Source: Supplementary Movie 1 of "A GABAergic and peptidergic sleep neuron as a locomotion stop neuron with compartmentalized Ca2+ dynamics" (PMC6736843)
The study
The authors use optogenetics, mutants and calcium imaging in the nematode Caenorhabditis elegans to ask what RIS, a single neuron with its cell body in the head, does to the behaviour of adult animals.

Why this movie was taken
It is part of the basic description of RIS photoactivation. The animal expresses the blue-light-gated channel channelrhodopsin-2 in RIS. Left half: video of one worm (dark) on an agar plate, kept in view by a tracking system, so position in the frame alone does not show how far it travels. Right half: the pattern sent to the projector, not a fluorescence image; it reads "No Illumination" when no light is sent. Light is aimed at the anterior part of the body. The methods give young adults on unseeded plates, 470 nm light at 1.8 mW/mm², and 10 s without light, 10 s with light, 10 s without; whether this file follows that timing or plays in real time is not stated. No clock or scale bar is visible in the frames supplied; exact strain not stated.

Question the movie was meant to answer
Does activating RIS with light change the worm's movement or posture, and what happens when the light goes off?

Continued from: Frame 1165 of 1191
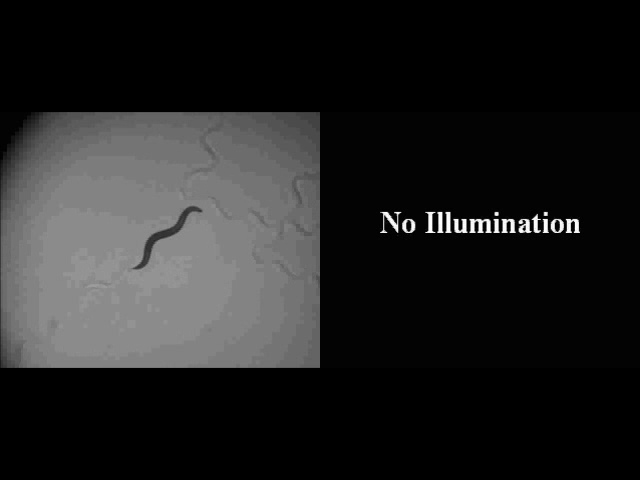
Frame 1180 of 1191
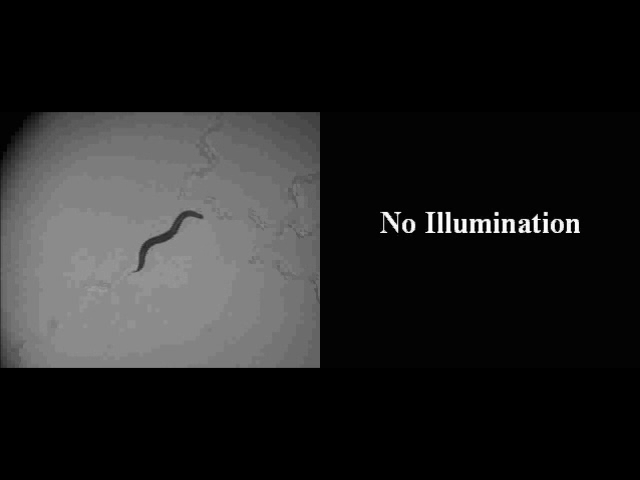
The worm is still crawling forward with RIS undriven, and the latest head bend is being passed to the neck. The hooked tip lengthens into a broad front bend with a straighter nose ahead of it, so this half-cycle is probably near its peak. Head motor neurons have not yet clearly switched to the opposing neck muscles. The trunk bends slip rearward along the body, and the tail's final curl shortens as it turns to a steeper angle, so curvature still leaves at the back.

Judged against those bends, the animal advances roughly 5–10% of a body length, in line with recent intervals; the older tracks are poor references here because compression updates the background late.

This adds continuity rather than a new phase. Steady, ongoing propulsion fits RIS holding the locomotor circuit back only transiently, probably through GABA, FLP-11 or both. One animal without a control lacking functional channel cannot exclude an effect of blue light itself.

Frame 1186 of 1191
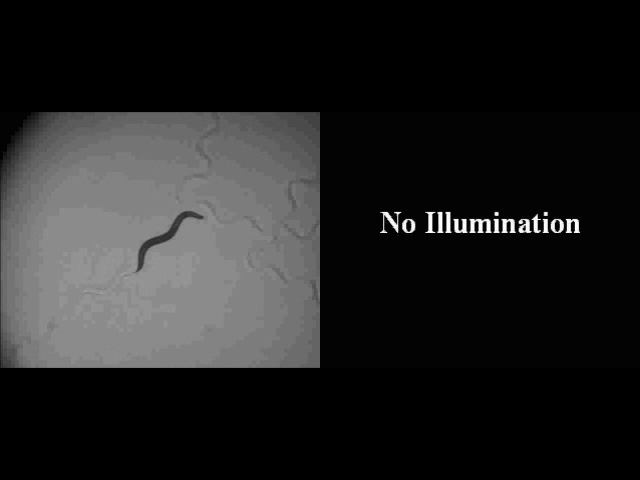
The worm is still crawling forward with RIS undriven, although these six frames show only a small step of it. The bends slip tailward by about 2–3% of body length, just what the recent pace predicts, and the nose straightens slightly ahead of the front bend. The head has not yet clearly switched to the opposing neck muscles, so this half-cycle is probably just past its peak. The tail stays beside nearly the same stretch of groove.

This is not a renewed arrest. The interval covers only about 6% of the roughly hundred-frame cycle, so little change is expected, yet the trunk moves; under light it did not move measurably over equally short intervals. Forward drive is therefore holding to the end of the record. The stop under light lasted for hundreds of frames, so the case for reversible, light-dependent suppression of locomotion is unchanged.

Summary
Crawling depends on head motor neurons that start bends, body-wall muscles that contract on opposite sides, and coupling that carries each bend tailward. RIS, a GABAergic and peptidergic interneuron, can probably oppose this drive. After a slow start the worm crawled forward and sped up until frame 523. A patch lasting at most three frames near 220 lay behind the head, so it probably missed RIS. From 523 to 822 light covered the front half, nose included. Bends travelled another fifth of a body length, slowed, and stopped by about 590; the arrest then held until after the light ended at 823. The head stirred about 15 frames later. The worm slid backward by about 5% of body length, then moved forward from about 890. Bends at first travelled at a third to a half of their earlier pace and approached it after about 1050, and the neck's switching interval shortened from about eighty to forty-five frames, the pre-light value. The dark and lit stages each last 300 frames, matching the 10 s stages in the methods if the movie shows about 30 frames per second. On that basis crawling took about 3 s per cycle and stopped about 2 s after light onset. RIS activity was never measured.

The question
The movie answers partly. The behaviour itself is clear: sustained light on the anterior body stops forward crawling while the worm keeps its bent posture, without reversing, coiling or shortening (frames 523–822). In the dark, the head moves first, the body slides briefly backward, and forward crawling then recovers gradually. That RIS causes the stop is less certain. Blue light alone is known to speed worms up (PMC11532408), which favours RIS, but this is one animal without a control lacking functional channel. In other work, mostly on larvae, RIS activation still quiets worms lacking GABA, whereas *flp-11* mutants accelerate under the same light (PMC4805538). Whether FLP-11 or GABA stops this adult, and whether its speed recovers fully, is not shown.

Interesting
First, the head stops last and recovers first, and even makes a slight nose dip during the arrest. Head circuits may be less inhibited by RIS, or may have to restart the rhythm for the trunk. I am moderately confident of the order. Imaging head and ventral-cord motor neurons during RIS activation would separate these.

Second, the stopped worm keeps its bends at nearly crawling depth and is at most about 2% longer. In the study's companion movie of an immobilised animal, muscle calcium fluctuations almost vanish during RIS activation and return when the light ends, so the rhythm probably halts at the muscle itself. A companion animal with all GABA neurons activated lengthens by about 5% at light onset and still bends. Steady muscle tone or agar could hold the shape here. I am confident of the posture, not the cause; activating RIS in liquid would test the agar.

Third, recovery begins with a short backward slide. RIS has been linked to pauses between forward and reverse movement (PMC7053779), so releasing it may let the reverse circuit act first, or this may be chance or passive recoil. I am confident of the slide but not of its meaning. Repeated trials that count reversals after light-off, with calcium imaging of AVA and AVB and in *unc-25* and *flp-11* mutants, would test it.

